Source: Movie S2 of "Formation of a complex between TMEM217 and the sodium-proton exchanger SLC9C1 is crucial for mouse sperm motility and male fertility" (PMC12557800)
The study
The authors made Tmem217 knockout mice and test what the protein does in sperm and male fertility. Mature spermatozoa are collected from the cauda epididymis, incubated in capacitation medium, and their motility is examined by video and computer-assisted sperm analysis at 10 and 120 min.

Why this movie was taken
It is the wild-type recording at the 120 min time point, one of a set that also includes wild-type at 10 min, knockout at both times, and knockout with a cAMP analog (dbcAMP) plus the phosphodiesterase inhibitor IBMX at both times. Single panel, greyscale, sperm bright on a dark background; no fluorescent marker is mentioned. Recorded at 50 frames per second (0.02 s between recorded frames) and played at 20 frames per second (1/2.5 speed); 420 frames, about 8.4 s of real time if every recorded frame is kept. No clock or scale bar is visible in the frames supplied.

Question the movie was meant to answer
How do wild-type spermatozoa move, if at all, after 120 min of incubation, and what do their flagella and paths look like?

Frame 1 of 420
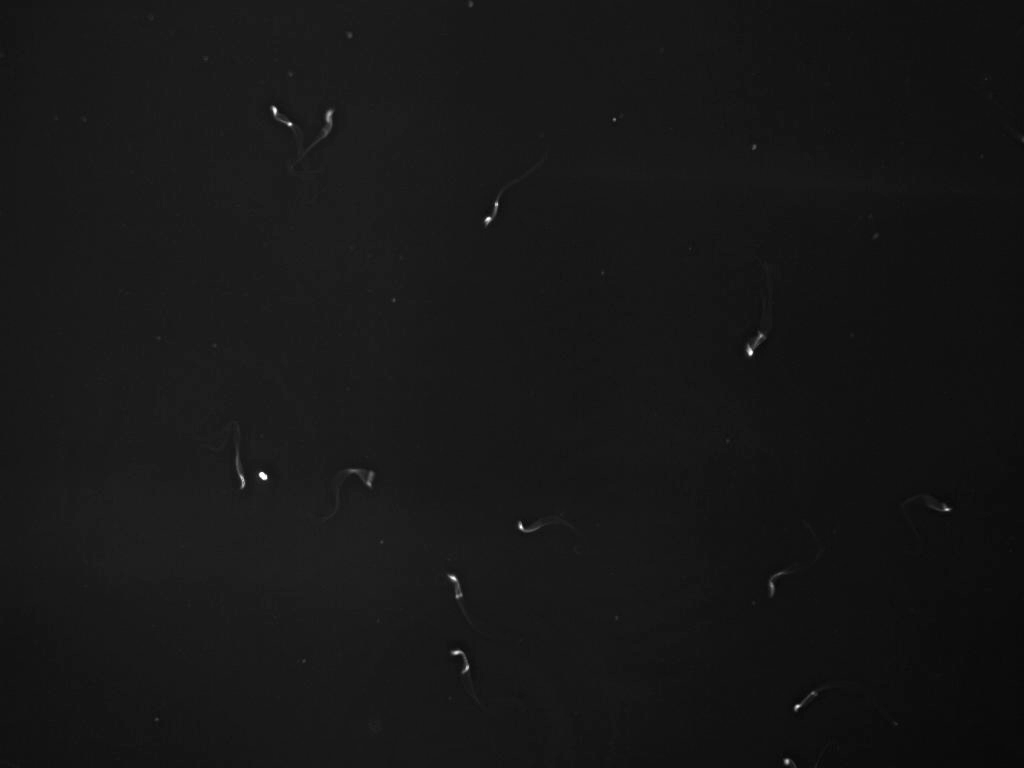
Mouse spermatozoa are driven by a single flagellum. Behind the hooked head, the mitochondria-wrapped midpiece leads into a long principal piece, and dynein motors along the axoneme use ATP to slide microtubules and send bends down the tail. From other work, bicarbonate and calcium activate soluble adenylyl cyclase, and the resulting cAMP acts through PKA to speed the beat. During capacitation, alkalinisation and calcium entry through CatSper help shift many cells to hyperactivated, deep, asymmetric beating. SLC9C1, a sodium-proton exchanger of the principal piece, is tied to this pH and cAMP signalling. The knockout comparison asks whether TMEM217 is needed for it, with dbcAMP and IBMX testing a cAMP shortage; this wild-type recording is the reference.

At 120 min about a dozen cells lie mostly well separated, so each tail can beat largely unhindered. Their head and probable midpiece scatter most light, while the thin distal tail fades. Many flagella are bent, some sharply near the head, and several heads or proximal tails are smeared into fans, probably because they swung during the exposure. That suggests active beating with large bends, consistent with hyperactivation, but a single frame cannot establish beat frequency, asymmetry or progress along a path.

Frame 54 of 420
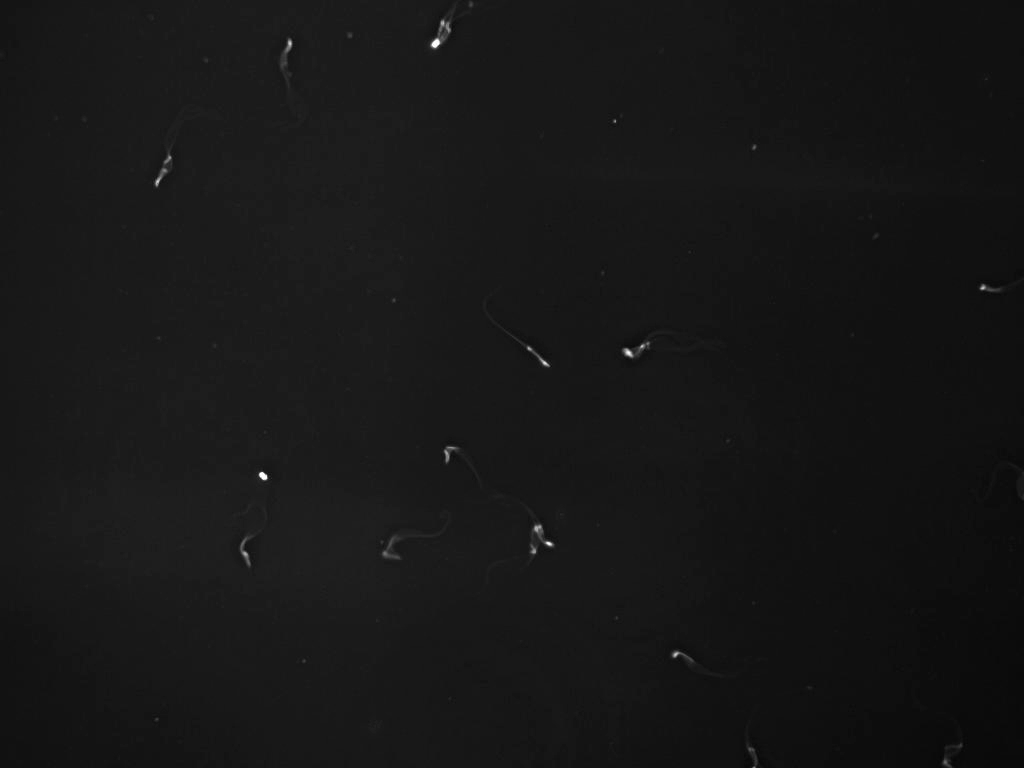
The wild-type spermatozoa are swimming under their own power: within about 1.1 s most shift by roughly one visible cell length, in different directions, while immobile particles stay put, which rules out bulk drift. Since mouse sperm are known to be about 120 µm long, speeds are probably near 100 µm/s, enough to show that their axonemal motors are still well supplied with ATP at 120 min.

Their paths are mostly curved. Two neighbours near the middle first travel in file, then both turn clockwise until their heads overlap; another nearby cell swings through a sharp turn and doubles back. Meanwhile heads and midpieces change angle repeatedly, and the flagella alternate between deep bends and nearly straight shapes. A beat that bends further to one side, as CatSper-driven calcium entry favours, would steer cells along such arcs. In other mouse sperm this bias gives circling when the cell does not roll about its long axis, while regular rolling straightens the path (PMC4354980), so these cells probably roll little. One bright unit right of centre trails two tails from one head region, so it is probably two attached sperm.

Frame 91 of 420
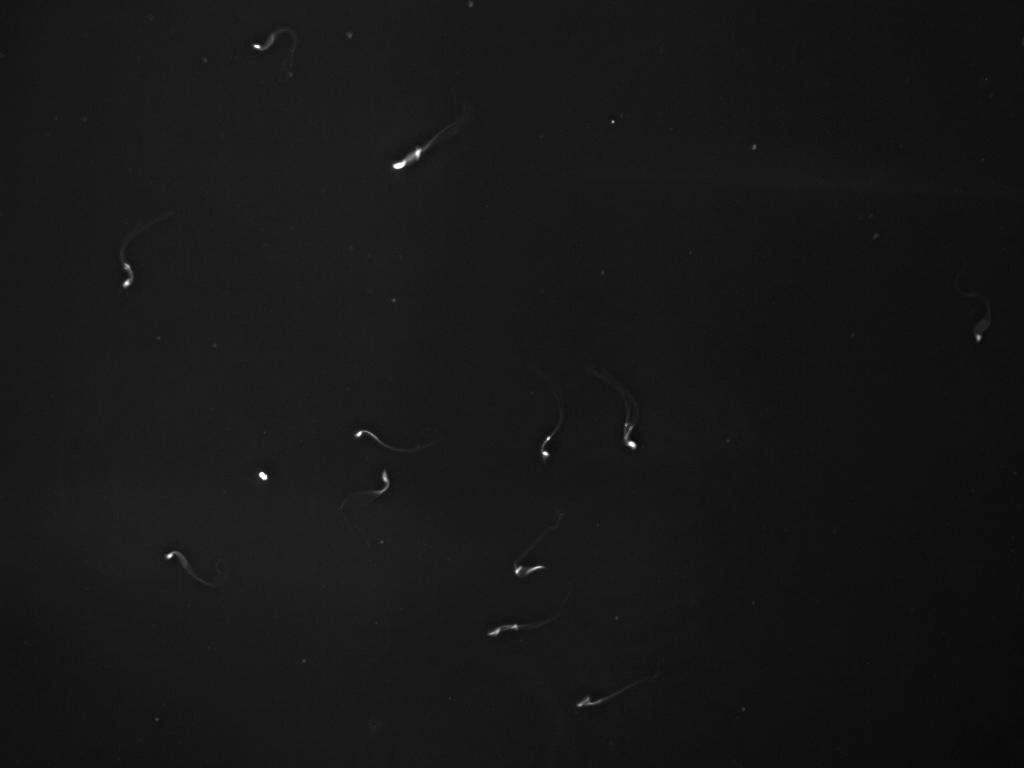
Most of these sperm turn their beat into continued progress, while their steering differs from cell to cell. In about 0.74 s several advance again by nearly a visible body length, and the two whose heads overlapped part and swim on, so that meeting was a crossing rather than lasting head-to-head attachment.

Some paths bend clockwise and others anticlockwise, and the sperm at the upper left runs nearly straight. Opposite turns argue against flow. They could come from the same one-sided flagellar bias in flat-headed cells lying on opposite faces; in other mouse sperm the cheek that faced the viewer set the circling direction (PMC4354980), though the hook is not resolved well enough to check here. The topmost sperm behaves differently: its flagellum swings from a deep curl through a straight shape to the opposite curl, about 0.22 s per full stroke, yet it gains little ground. That fits hyperactivated, low-linearity beating, but brief adhesion is possible.

The brightest object, newly in view, is probably a group of sperm attached at the head: three or more tails trail from one head mass, splaying and closing as it advances.

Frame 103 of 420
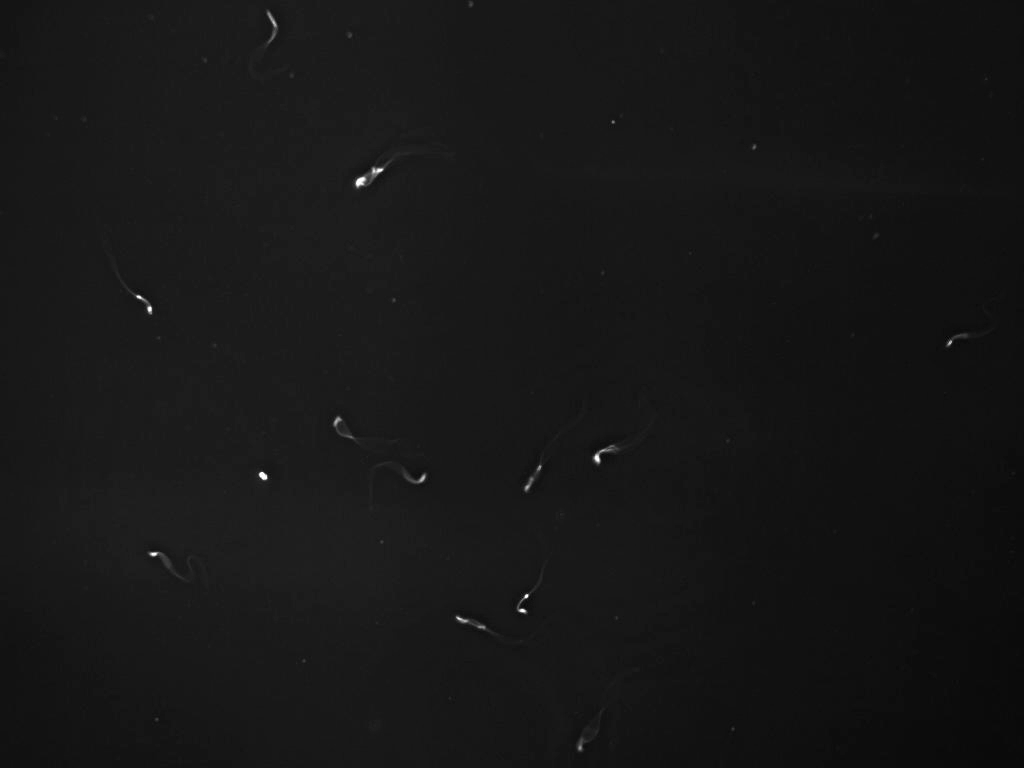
Over this 0.24 s the wild-type sperm use the same beat both to advance and to reorient. The two neighbours left of centre, now separating in opposite directions, alternate a deep curve with a straighter or hooked form about every 0.04 s, suggesting roughly 12 beats per second, although faster beating could be aliased. Several cells gain a third to half of a visible body length.

Others spend much of the cycle turning. The topmost sperm swings its head widely from side to side while barely moving forward. Its deep strokes take about 0.22 s each, so the 90° difference between its first and last headings may be partly stroke phase; slow, large bends with little gain fit hyperactivation, but adhesion is not excluded. The lowest sperm pivots anticlockwise by about 50° while gaining roughly a third of a body length, and the one above it opens a sharp fold near its head, travels on, then bends again. In mouse sperm, such deep proximal bends typically accompany CatSper calcium entry, so that pathway is probably active, but calcium and cAMP are not measured here.

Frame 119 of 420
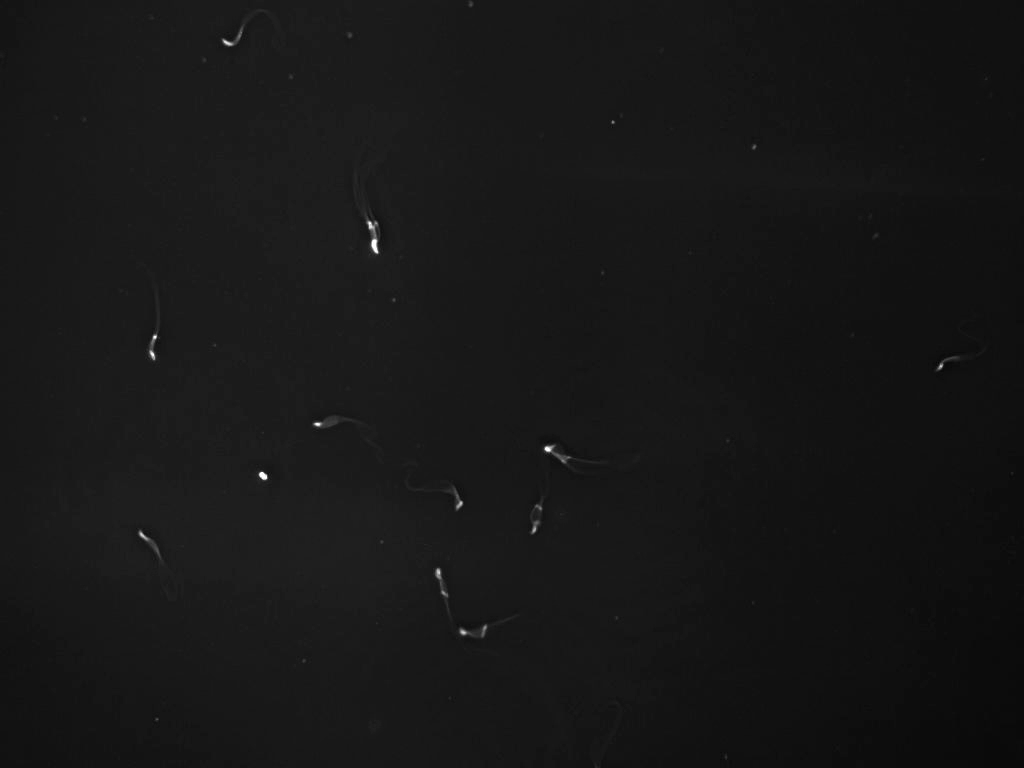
The wild-type sperm now look like a mixed population, with fast-beating cells that travel and deep-bending cells that mostly reorient. In 0.32 s the brightest group advances over half a visible body length while turning anticlockwise, several tails beating behind its shared heads. In other work a trio of mouse sperm joined at the head progressed faster than single cells (PMC4354980); this group covers slightly more ground than its neighbours, but one group cannot show a benefit. By contrast, the left member of that separating pair curls deeply, straightens and curls again for little gain, and the sperm at the far right swings its head through a wide arc for about a quarter of a body length, as hyperactivated cells do.

Individual cells also shift behaviour. The topmost sperm keeps swinging and turning but now gains about a third of a body length, arguing against adhesion, and the lowest carries its head out of view, so its pivoting was temporary. The upper-left sperm, nearly straight before, veers clockwise. Changing calcium or cell roll could explain such switches; neither is measured.

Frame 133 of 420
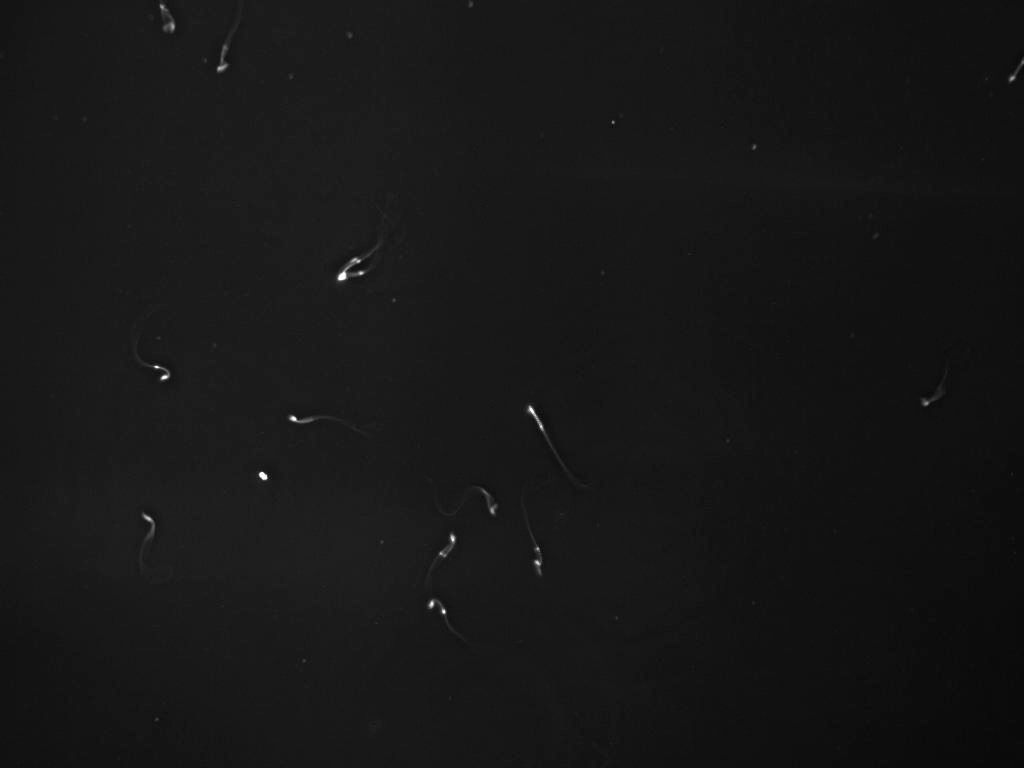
The wild-type sperm keep both behaviours, steady progress and sharp reorientation. The brightest group, which had been curving anticlockwise, now swings about 50° clockwise within 0.28 s, its midpieces splaying apart behind the shared heads. Unequal thrust among the attached flagella or a roll of the whole group could turn it, so this need not reflect changed calcium or pH signalling in any one cell.

The joined pair and the single sperm that overlapped right of centre separate by opposite swimming, each gaining a third to half of a visible body length. The left-hand neighbour near them alternates a deep hook with a shallower opposite curve about every 0.05 s, close to the earlier 12 beats per second, and advances despite this uneven stroke.

The topmost sperm turns another 90° or so. The far-right one still swings its head widely, repeating its bends about every 0.08 s for only a quarter of a body length, and the lower-left sperm also swings with little gain. Two more sperm enter at the edges, head first.

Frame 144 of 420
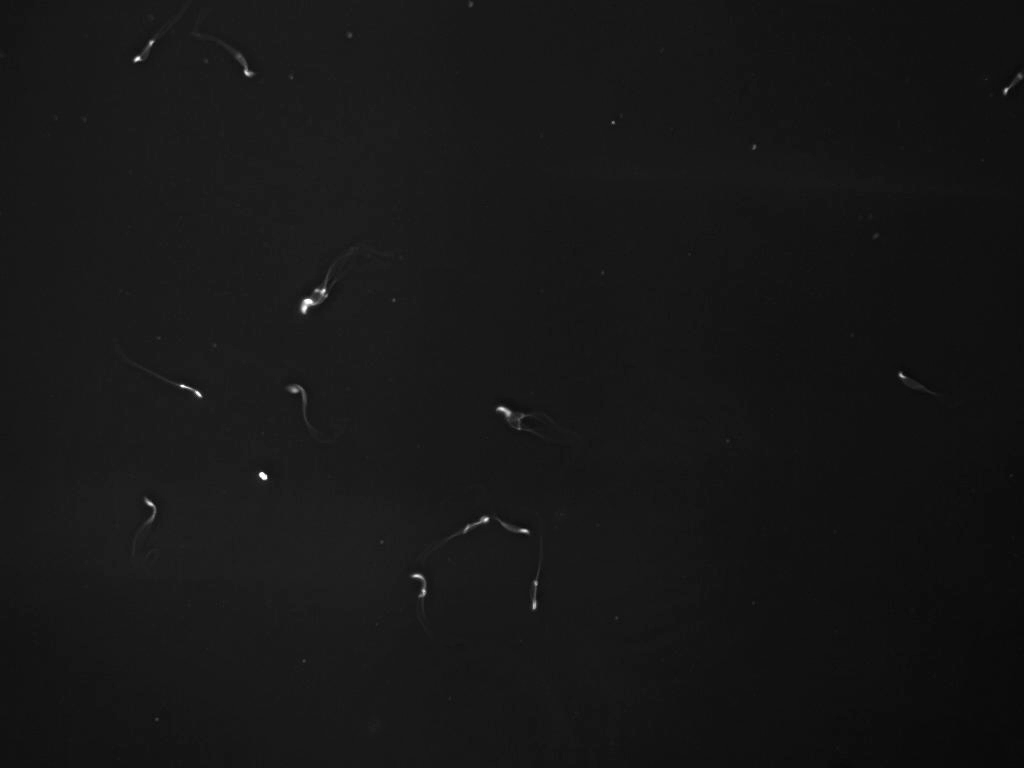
The wild-type sperm keep converting their beat into both travel and turning, and cells differ in how they split it. In 0.22 s most gain a quarter to nearly half of a visible body length. In the lower-central cluster, one sperm with a shallow bend and fairly straight tail follows closely behind a neighbour that bends more deeply, yet both cover similar ground. This follower has arced smoothly clockwise since the recording began, now through more than a full turn on a circle about one body length across. In other mouse sperm, an asymmetric beat without rolling gives just such circles (PMC4354980).

The sperm just left of centre instead folds sharply behind its head and rotates clockwise by more than 45° for about a quarter of a body length, as hyperactivated cells do. The joined pair right of centre goes from nearly parallel, straight tails to splayed midpieces while turning anticlockwise, so its two flagella do not stay in step.

The brightest group continues clockwise, then swings back within about 0.1 s, so its turns alternate as a slow side-to-side weave.

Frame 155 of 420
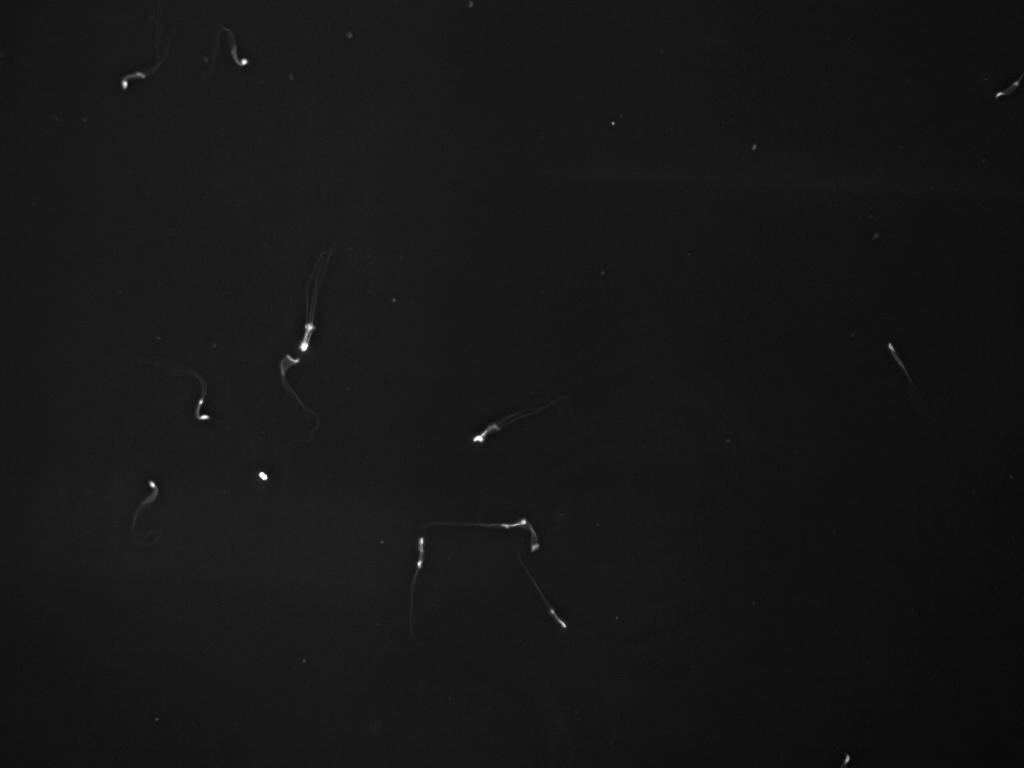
Several wild-type sperm are switching between a straighter, travelling stroke and a deep proximal bend within single beats. The clearest case is the sperm at the left, left of the brightest group. It glides with a nearly straight flagellum for about 0.1 s, then folds just behind the head over the next 0.12 s until the proximal tail stands nearly at a right angle, its body swinging clockwise. A slow, one-sided bend like this fits hyperactivation, where CatSper-carried calcium probably biases dynein sliding to one side, though no opposite bend is seen yet for comparison.

The brightest group advances on a nearly steady course as its tails draw together, which would align their thrust. It now meets the single sperm below it, whose head swings side to side about every 0.08 to 0.09 s, again near 12 beats per second. In the lower cluster, the sperm circling smoothly clockwise now closes on its deeper-bending neighbour, so deep bending costs that cell progress here, contrary to their earlier equal gains.

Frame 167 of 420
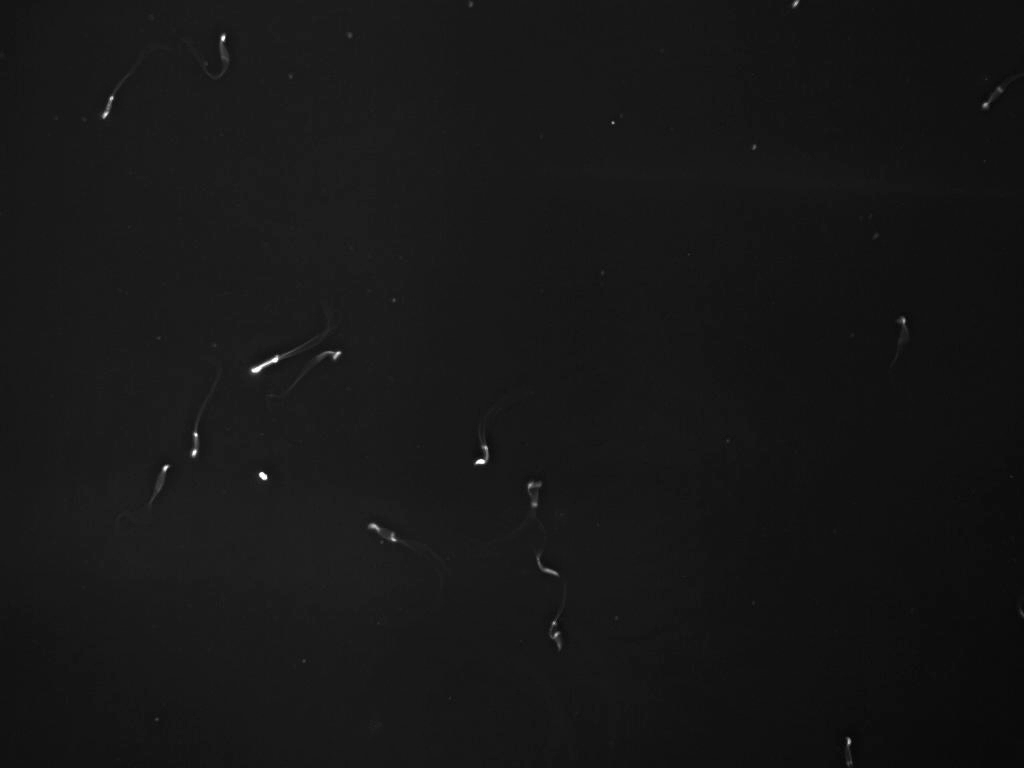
The wild-type sperm are mostly in a reorienting phase, and the clearest change is in the lower cluster. The sperm that had circled clockwise for 3 s touches its deeper-bending neighbour and, within about 0.25 s, swings nearly 90° anticlockwise, starting an arc of the opposite sense while the neighbour heads the other way. In other mouse sperm a single roll about the long axis flips a circling cell from one direction to the other (PMC4354980), so a roll is likely, but deflection by contact is also possible.

The joined pair just right of centre rotates anticlockwise with repeated neck hooks toward the clockwise side; with two flagella superimposed, those bends cannot be assigned to one cell. The left sperm releases its fold and swims on almost straight, with no equally deep opposite bend apparent. The right-hand sperm of the upper pair swings its head through more than 90° in one deep stroke, with little displacement.

The brightest group and the sperm it met cross within about 0.15 s and separate, both turning clockwise. They did not stick, but contact could have contributed to those turns.

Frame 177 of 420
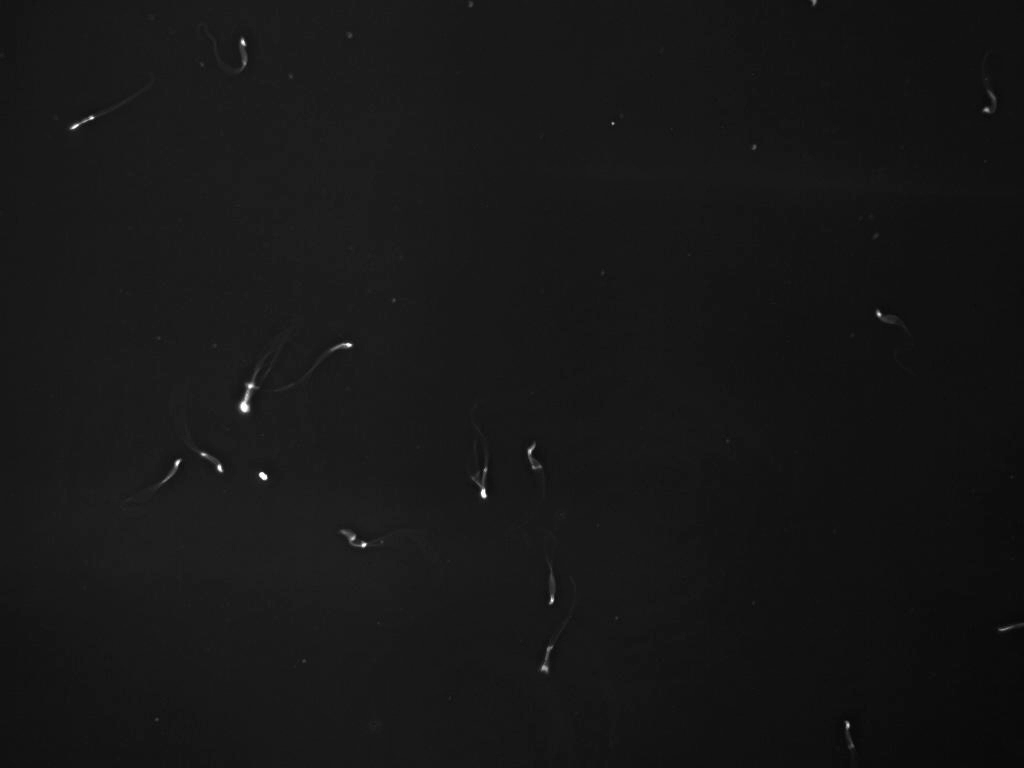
The wild-type sperm are still beating strongly, and the right-hand cell of the upper pair shows one complete, very slow stroke. Its flagellum starts as a deep U with the head up, reverses into an arch that carries the head down and right, and returns to the U after about 0.2 s, with little gain. That is near 5 beats per second; in other work a hyperactivated mouse sperm beat at about 3.7 per second with extreme proximal curvature (PMC4354980). Because both bends are deep, one-sidedness does not hold for every cell.

The lower-middle sperm hooks its head to the same side about every 0.1 s while advancing, so bias and travel can coexist. The left sperm hooks clockwise at the neck, holds the fold, then opens it facing anticlockwise: hook and turn point opposite ways, so bending farther along the flagellum probably sets the turn.

The brightest group turns back anticlockwise as its tails splay again, so its post-crossing turn was brief.

